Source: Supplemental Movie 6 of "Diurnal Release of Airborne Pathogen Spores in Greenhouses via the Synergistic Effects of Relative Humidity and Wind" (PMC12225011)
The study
The authors study how airborne fungal pathogens of greenhouse vegetables respond to changes in relative humidity and to wind. Their main species is Corynespora cassiicola, which causes target leaf spot of cucumber. They use microscopy, force measurements, spore traps and a wind tunnel.

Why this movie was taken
It is one of several films of other fungi, made for comparison with C. cassiicola. This one shows Botrytis cinerea, with its spores (conidia) and the hyphae that carry them, while the relative humidity is lowered. For C. cassiicola, the fungus was grown on a small block of agar medium in a sealed acrylic box, and calcium chloride, a drying agent, was then added under the microscope; the same set-up was probably used here, but this is not stated. It is a single-panel light microscopy view; no stain or fluorescent marker is mentioned. A red circle is drawn on the image; its meaning is not explained. Humidity values, frame interval, playback speed and scale are not given.

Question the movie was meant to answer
What, if anything, happens to the spores and hyphae of B. cinerea, in shape, position and attachment, as the surrounding air becomes drier?

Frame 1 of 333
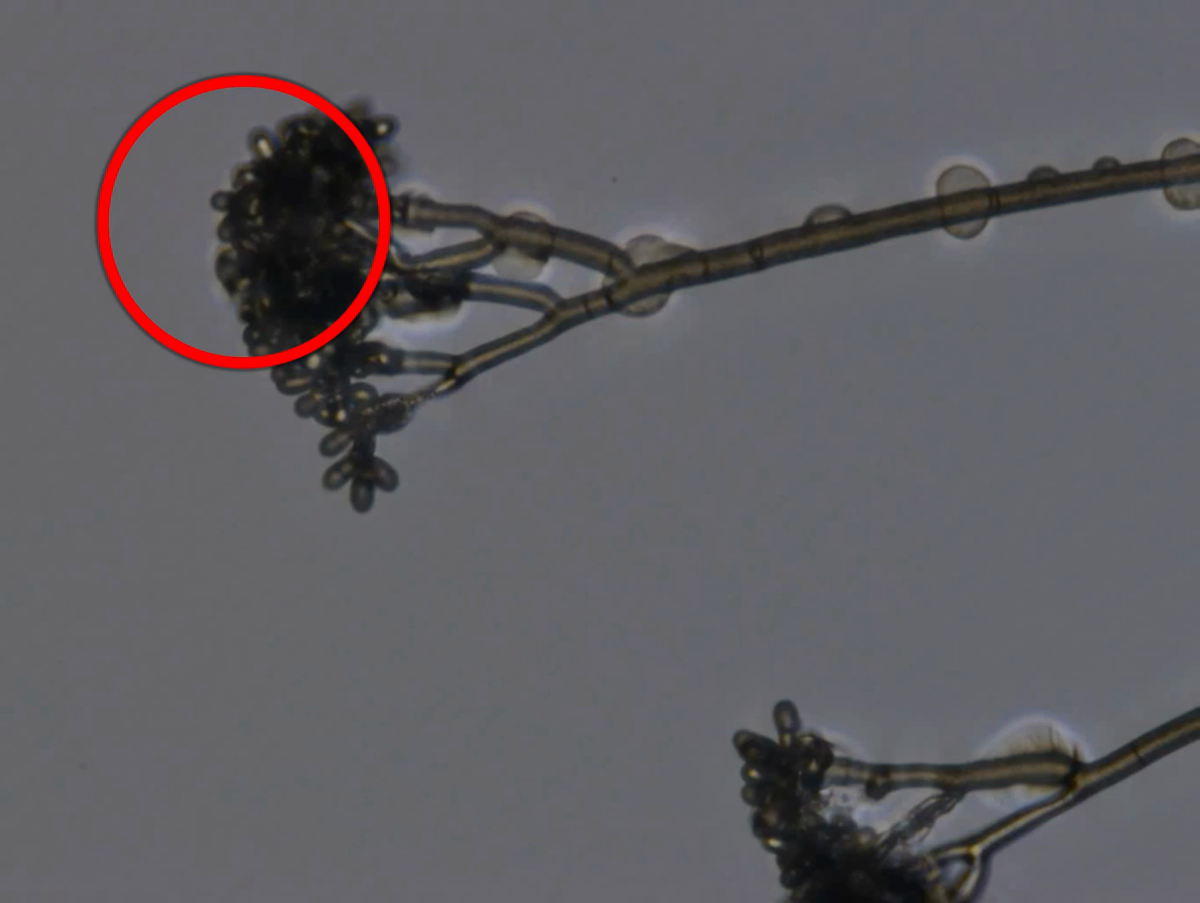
These are two conidiophores of Botrytis cinerea, the aerial stalks that lift the grey mould's spores into moving air. Each is a septate hypha, with cross-walls visible along the main stalk, that forks near its tip into short branches carrying crowded conidia. In this species conidia are known to bud together from swollen branch tips (ampullae), each held by a tiny neck, or denticle. Walls and turgor keep the stalk extended; as water leaves, thin-walled parts can collapse and the stalk can twist, which other work links to shaking spores loose. Drying the air tests whether that happens here, and whether conidia shrink, move or detach.

At the start, the fungus looks hydrated and mostly intact. The main axes are straight and evenly cylindrical, and the conidia at the cluster edge are plump ovals still grouped around their branch tips. Clear rounded bodies on the stalks are probably droplets, either condensed or exuded, which would fit very moist air. Not every cell is turgid, though: one lower branch narrows to a thin, crumpled strand just behind its spores, and the second conidiophore has a similarly wrinkled branch, so some segments had probably collapsed before filming, through age or earlier drying.

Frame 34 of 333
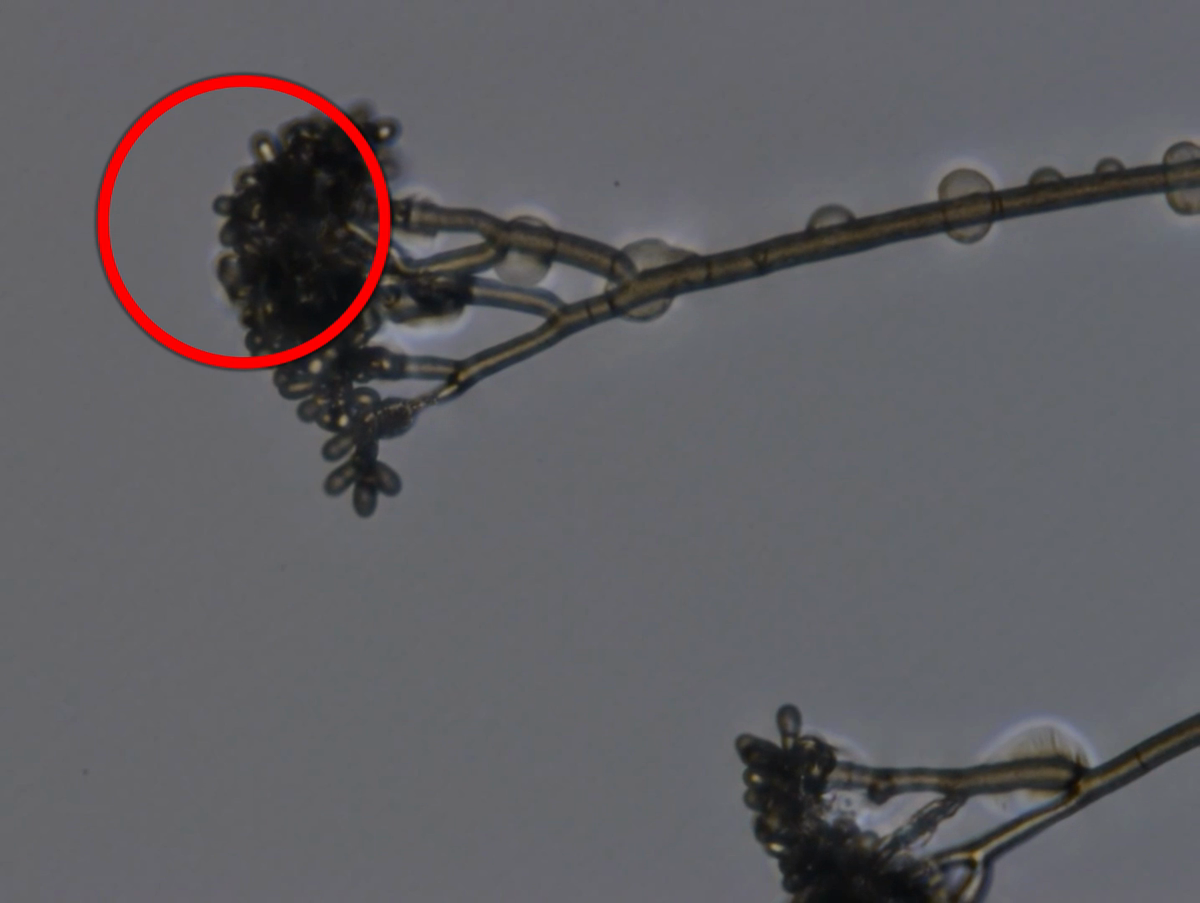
The fungus has not yet visibly responded to drying. Both conidiophores keep their width and branch angles, the axes remain untwisted, and the conidia that can be made out at the cluster edges are still plump and attached, including the small rosette at the end of the already collapsed lower branch. That segment has not crumpled further, so it still looks like older damage. The slight displacement late in the interval is shared by both stalks and a separate speck, so it is a shift of the whole view rather than hyphal bending.

The rounded bodies on the stalks also keep their size. If they are water droplets, the air next to the hyphae is probably still close to saturation, because the drying agent has not been added or has not yet taken effect; solutes in an exudate could also slow their shrinkage. The stalk cells have therefore probably lost too little water for their walls to buckle.

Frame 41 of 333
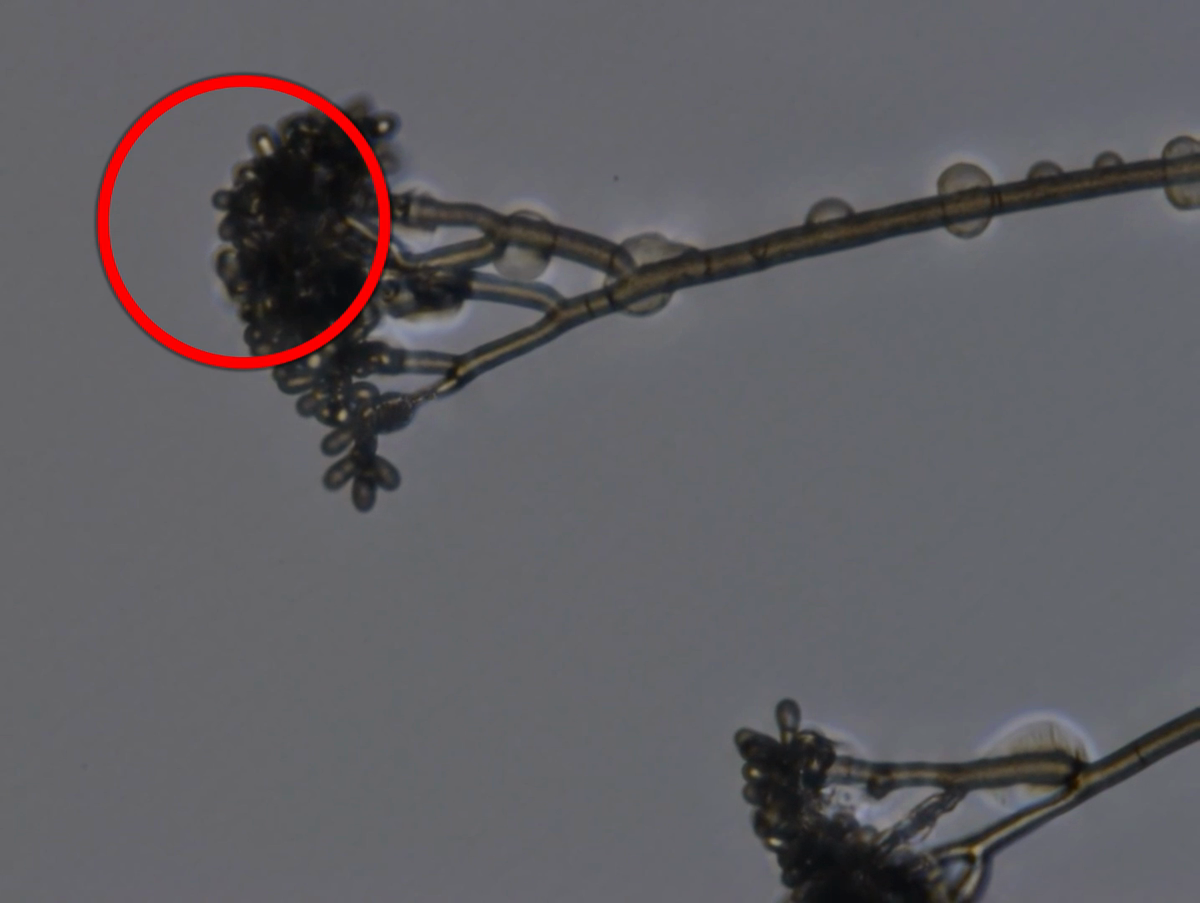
Neither conidiophore shows a drying response yet. The stalks and branches keep their width, forking angles and straight cross-walls, with no buckling or twisting, and the conidia that can be followed at the cluster edges, including the rosette beyond the collapsed segment, stay plump and attached. Both stalks, their droplets and the background specks all rise together by the same small amount, so this is again a shift of the view and not hyphal movement.

The droplets still hold their size. Small droplets of pure water should evaporate quickly in dry air, so their persistence fits air that is still humid around the hyphae, although the unknown frame interval and possible solutes limit that reading. Turgor and wall stiffness are probably still supporting the living segments, so nothing yet tests how firmly the denticles hold the conidia.

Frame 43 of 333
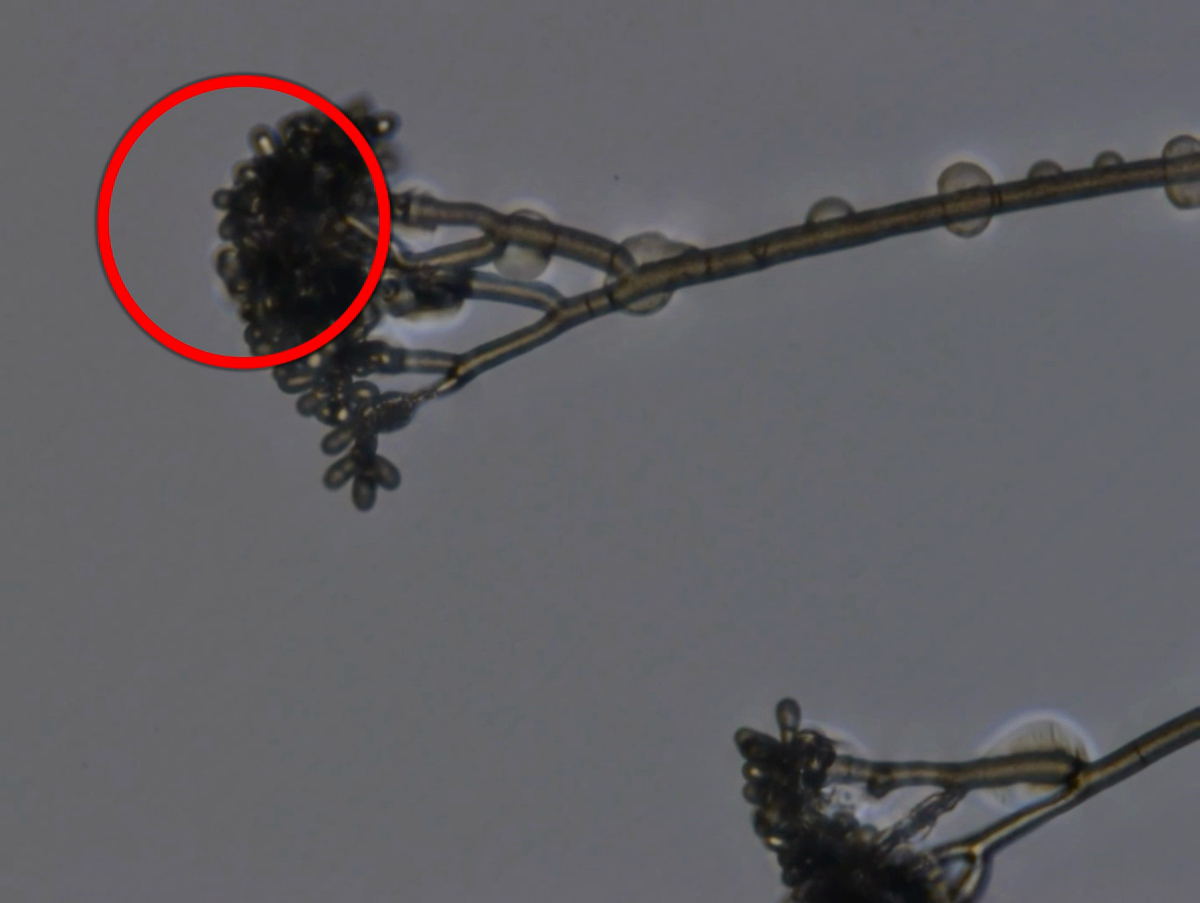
The fungus did not visibly respond over these two frames. The conidiophores keep their width, branching and straight axes, the followable conidia stay plump and attached, and the crumpled segment behind the lower rosette has not collapsed further. So the living stalk cells have probably not lost enough water to buckle, and the spore attachments remain untested.

The bodies on the stalks also hold their size, but they are a less certain humidity gauge than I suggested. The large one at the fork of the second conidiophore carries fine radiating lines, which a drop of clean water would not be expected to show. It may be an exudate with a wrinkled skin or precipitated material, and solutes or a skin would slow its evaporation. Its persistence therefore cannot by itself show that the air is still near saturation.

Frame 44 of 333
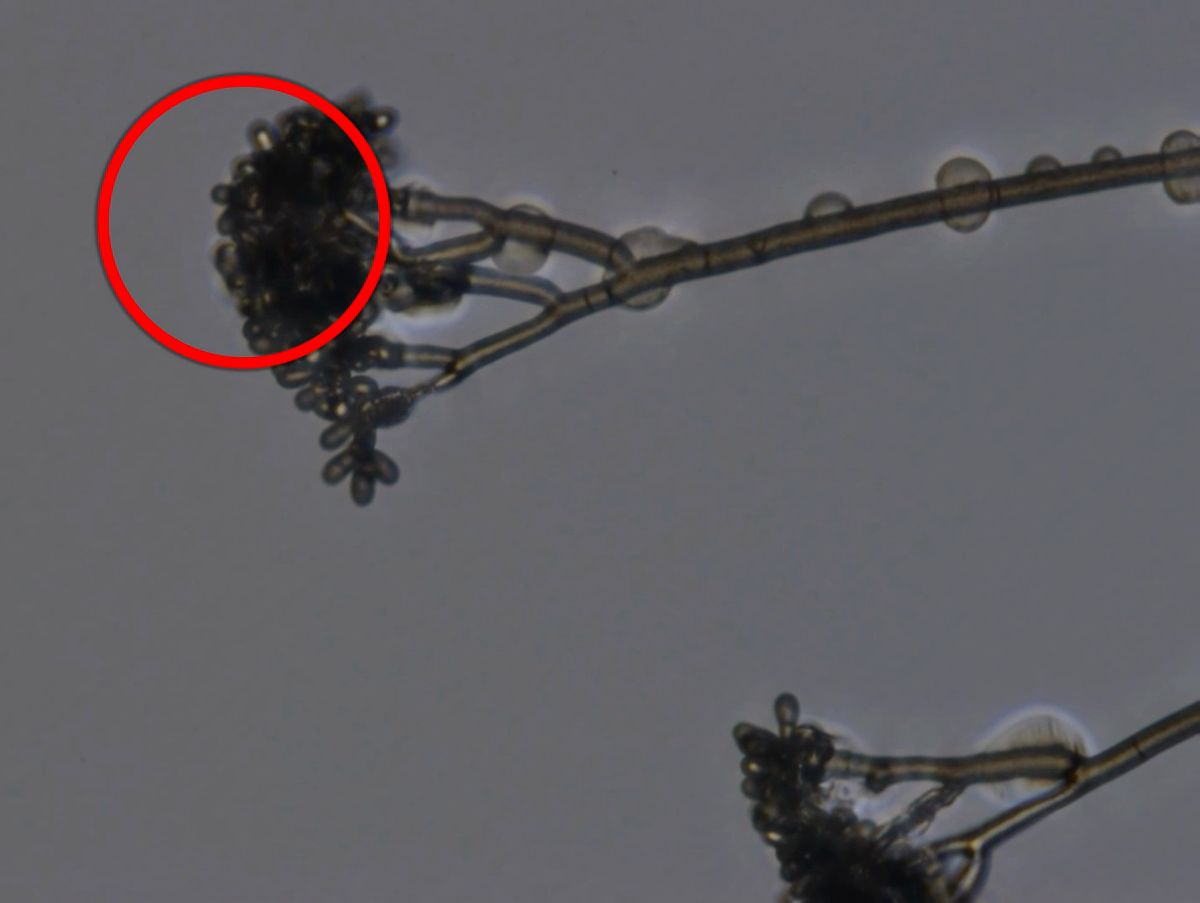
The fungus shows no visible drying response in this single-frame step. Both conidiophores, their droplets and the free speck shift together by the same small amount, so the view or the whole sample moved. A stalk that was bending or twisting as it lost water would instead change its angle relative to its neighbour, and neither does.

The living segments keep their width and straight cross-walls on both sides of each fork, so their walls are probably still supported by turgor, their own stiffness or both. The rosette of conidia beyond the collapsed segment also rides along without swinging. That shrivelled strand is therefore still holding its spores, although such a small, shared displacement puts little load on it or on the denticles and says little about how strongly they are attached.

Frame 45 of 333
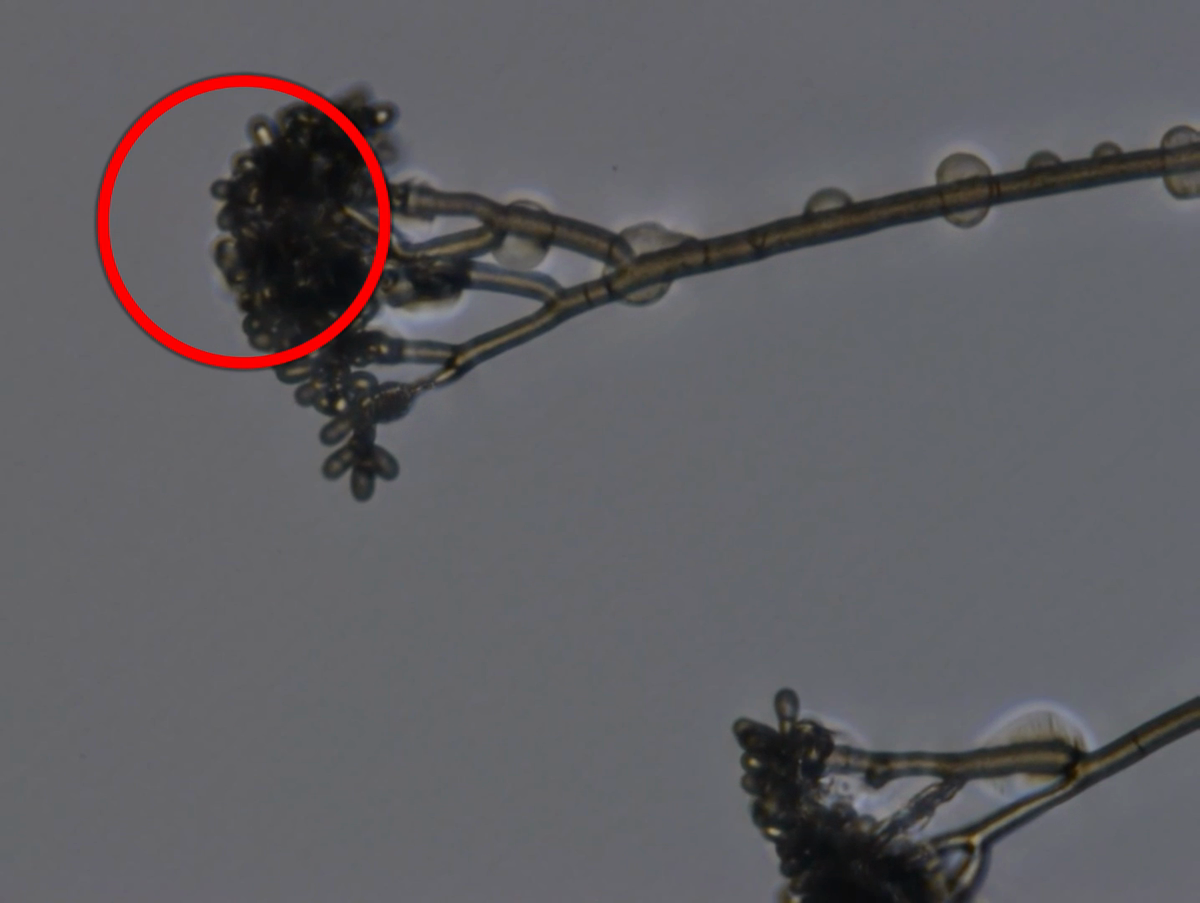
The fungus still shows no drying response in this single-frame step. Both conidiophores, their droplets and the free speck rise together by about the same small amount, continuing the earlier drift. Shrinkage of the agar beneath could in principle carry both stalks along, but a speck that appears unconnected to them would not be expected to keep pace, so movement of the stage or whole chamber is more likely.

Within that shared shift, the branches keep their width and fork angles, and the cross-walls stay straight. The conidia that can be followed at the cluster edges remain plump and attached, including the rosette beyond the collapsed segment. The living cells have therefore not lost enough water to deform visibly, though a stiff wall could hide a modest fall in turgor. Conidia deep in the dark cluster cannot be judged.

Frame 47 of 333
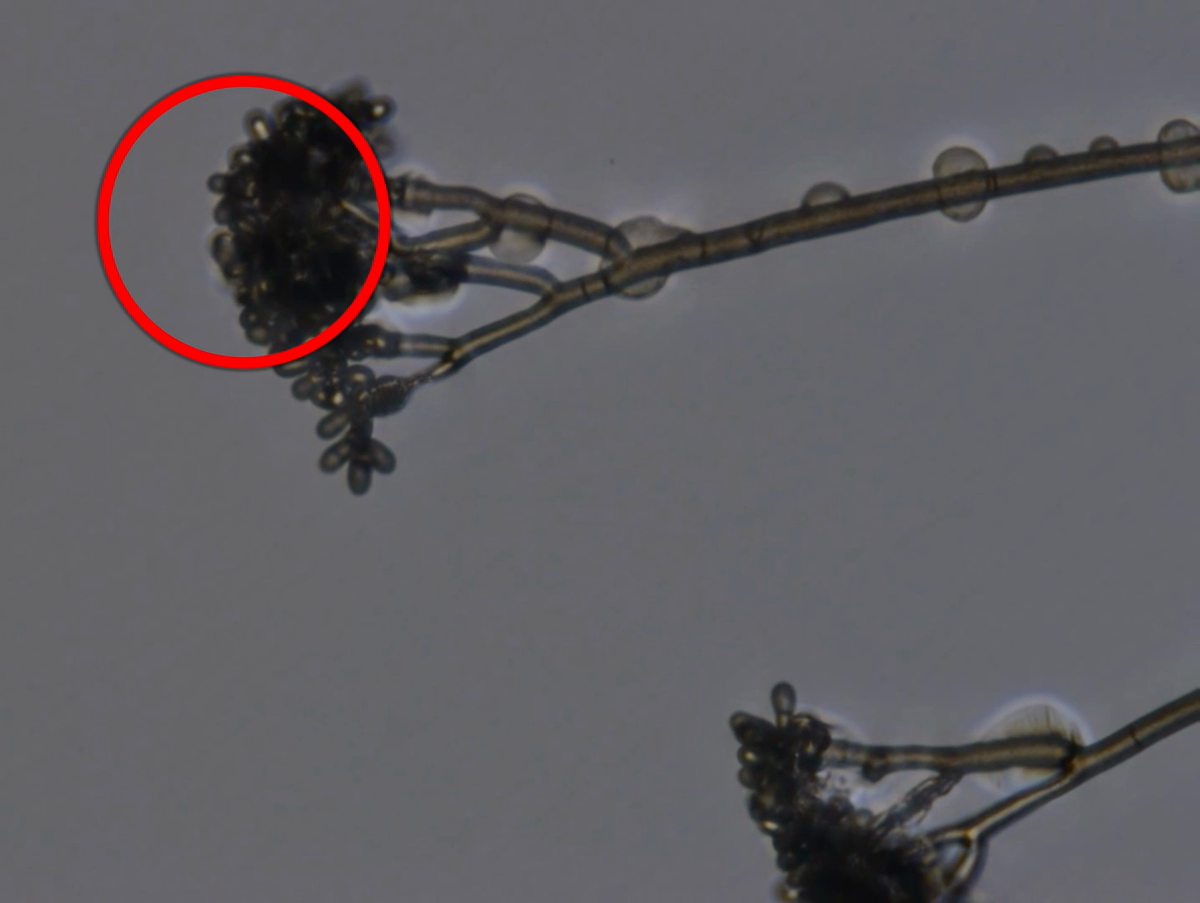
The fungus shows no visible response to drying over these two frames. Both conidiophores hold still at first, then move together with their droplets and the free speck in one small step. Gradual water loss from the hyphae would not be expected to carry an unconnected speck along, so this again looks like movement of the stage or chamber.

Within that shift, the living branches keep their width and fork angles, and the cross-walls stay straight, so no stalk cell has buckled or twisted. The conidia that can be followed at the cluster edges remain plump and attached. The rosette beyond the shrivelled strand keeps its angle to the parent branch, so that dead-looking segment is neither twisting nor giving way further. The denticles have probably still not been loaded by any movement of the fungus itself.

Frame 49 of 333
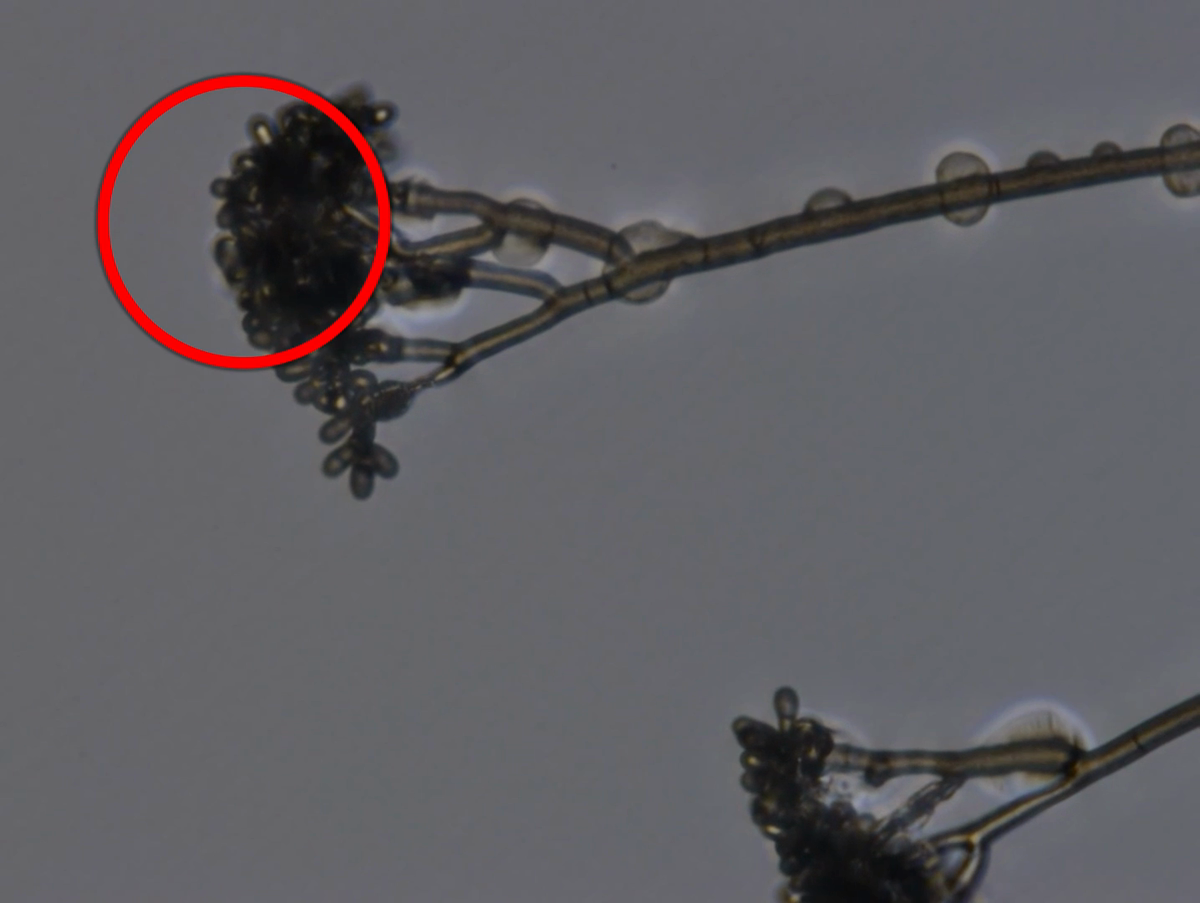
The fungus still shows no visible drying response. Both conidiophores, their droplets and the free speck move together by the same small amount, this time downward, opposite to the rise seen around frames 41 and 45. Steady water loss from hyphae or agar would be expected to pull the stalks progressively one way. A reversal that also carries an unconnected speck therefore fits movement of the stage or chamber better, and further weakens the agar-shrinkage alternative.

Relative to one another, the cells have not moved. The living branches keep their width and fork angles, and the rosette beyond the shrivelled strand keeps its plump conidia and its angle to the parent branch. The droplets have not shrunk measurably. Any water lost so far is probably too little to deform the stalk walls, and small whole-sample movements like this one dislodge no conidium that can be followed at the cluster edges.

